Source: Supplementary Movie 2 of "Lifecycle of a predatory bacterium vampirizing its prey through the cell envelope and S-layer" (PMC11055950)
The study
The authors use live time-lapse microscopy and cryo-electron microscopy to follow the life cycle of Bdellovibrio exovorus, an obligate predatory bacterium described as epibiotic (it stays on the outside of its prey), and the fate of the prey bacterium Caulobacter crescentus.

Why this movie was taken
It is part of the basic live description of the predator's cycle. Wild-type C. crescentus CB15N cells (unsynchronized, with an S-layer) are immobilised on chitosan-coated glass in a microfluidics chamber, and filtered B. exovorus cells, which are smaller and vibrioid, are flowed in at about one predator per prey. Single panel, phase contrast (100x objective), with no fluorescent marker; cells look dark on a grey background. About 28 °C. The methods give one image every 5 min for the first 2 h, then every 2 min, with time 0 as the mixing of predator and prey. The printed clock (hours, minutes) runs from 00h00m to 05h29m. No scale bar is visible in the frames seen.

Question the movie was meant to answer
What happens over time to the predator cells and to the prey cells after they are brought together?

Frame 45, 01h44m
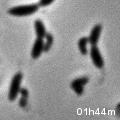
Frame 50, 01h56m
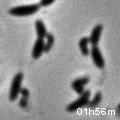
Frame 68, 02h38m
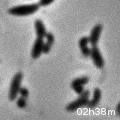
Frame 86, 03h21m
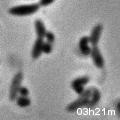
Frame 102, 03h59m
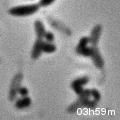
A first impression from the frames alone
One predator anchored on the future swarmer half drains both halves in sequence, with a gradient from the waist. Frames show: the attacked half pales first (marginal at 01h44m, clear by 02h38m). The stalked half then pales, at 03h21m most strongly next to the waist and least near the stalk pole, and by 04h22m both halves are pale. When the predator opens at 04h15m only its first lobe is held to the prey, by a tapered end on the non-stalked half. Inference: the cytoplasms probably still communicated through the narrow waist, which delayed drainage and gave a spatial gradient. Alternatively, the hooked predator's free end, which lies close to the stalked half from about 02h38m, also digested it. A second feeding point on one predator would be unexpected.

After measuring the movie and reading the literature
One predator empties both prey halves together
A single predatory bacterium fixed to one half of a dividing prey cell was followed by paling of both halves on the same schedule, not one after the other, although in this one cell the far end of the other half lagged by about 38 minutes.

The test that would settle the cause, a diffusible tracer or photobleaching across the prey waist, cannot be run on these movies. What follows is about paling in phase contrast.

Caulobacter divides by pinching at a waist into a stalked and a swarmer half. The first reader saw one external predator, fixed to the swarmer half, drain that half first and the other later, with a gradient from the waist.

The anchor is right: when the outer progeny leave, one cell stays held by a tapered end on the non-stalked half.

The sequence is not supported. Measured on the flank away from the predator and scaled between start and ghost, the halves hold 0.99 and 0.98 at frame 45, 0.85 and 0.85 at frame 68, 0.59 and 0.60 at frame 86. The lag at half-loss is -1 frame [-5, 4], and about zero on all three flanks; lags under 12 minutes remain possible. Clipped early frames and a darker stalked half probably misled the eye. A second prey in the same field agrees (lag 2 [-1, 5]). One prey in Movie 3 agrees from 65% down, but its attacked arm leads by 24 frames at the 80% level, which counts against.

The gradient is real from half-loss on, in one cell of three: the stalk pole lags the waist end by 16 frames [13, 20], about 38 minutes. It is unresolved at 80%, weak on the predator side, and absent in the second prey. The waist end even pales before the attacked half, so drainage away from the junction does not explain it. A halo is disfavoured, not excluded. Retraction of the remaining cytoplasm is possible: the paper's Fig. 2d shows an inner membrane pulled away from a pole.

A second feeding point is unlikely: the second prey, with a free end lying alike, shows no early paling there.

Shared content is my best account (about 0.65). Both halves lighten in one frame step when the last predator cell leaves in two of three cells, though part of the target's step is global, since uninfected objects rise by 3-4 levels too. The paper reports inner-membrane fragmentation inside intact outer layers and loss of leftover mCherry at release.

The paper already has the core. Its model, Fig. 6, draws a constricted prey with one predator beside the waist and both halves fading together, and Fig. 4a shows both lobes losing mCherry. The nearest other work is B. bacteriovorus cutting the septum of dividing prey from inside. What is left is a timing measurement in a few cells and one unexplained polar lag.

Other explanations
1. Attacked half first, the other delayed by the waist: about 0.15. For: Movie 3 at 80%; possible lobe difference in Fig. 4a; the far stalk pole lags. Against: whole-half lag about 0 in 2 of 2 Movie 2 cells.
2. The free end also digests the stalked half: about 0.08. For: earliest paling lies there in the target. Against: prey 2 has a free end against its lower half with no early paling there (107 versus 105); outer lobes leave freely; Movie 3's distal arm pales with no predator seen near it; the paper draws one feeding pole, opposite the flagellum.
3. The gradient is a phase halo of the neighbouring predator: about 0.2. Against: measured on the opposite flank and on the axis; near rows 50 and 53 do not darken when the outer lobes leave; absent in prey 2. For: weakly resolved on the predator side, and no calibrated phase image exists.
4. Retraction of the remaining cytoplasm toward the stalk pole, or a persistent granule: about 0.35 as cause of the gradient. For: dark patch in the ghost at rows 54-58; cryo-EM Fig. 2d shows an inner membrane pulled far from the pole with granules present in an attacked prey. Not tested here.
(3 and 4 concern the gradient only, so the figures do not sum with the main claim.)

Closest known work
PMC11055950 (source, opened): nearest. Fig. 6 draws and Fig. 4a shows both halves of a constricted prey fading under one predator. Left as new: the measured equal timing of the halves (2 cells, plus 1 with an exception) and an unexplained polar lag in 1 cell.
PMC10127604 (opened at passages): B. bacteriovorus secretes Bd3285 that cleaves the septum of dividing E. coli. Same: one predator occupies both halves of a dividing prey. Differs: predator inside, prey rounds up, wall cut; here the predator stays outside and the waist shape survives.
PMC5607218 (opened at passages): late Caulobacter halves are joined by a narrow inner-membrane tube; no predation.
PMC10294633 (search listing only): progeny mode depends on prey size; prey compartments are not mentioned in the listing.
Eight searches found no half-by-half measurement for an external predator.

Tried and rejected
Raw grey levels alone (clipping, different starting darkness). Predator-side flank as main measure (overlap), though reported. Predator arrival as a halo test (brightness settles over the first frames). Movie 3's isolated left cell, whose upper part pales long before a sharply bounded lower part: it would favour sequential draining, but an out-of-plane predator may overlie the dark part (a blur leaves it at frame 54), so it is neither counted for nor excluded as evidence against. First prey-2 fit failed, redone.

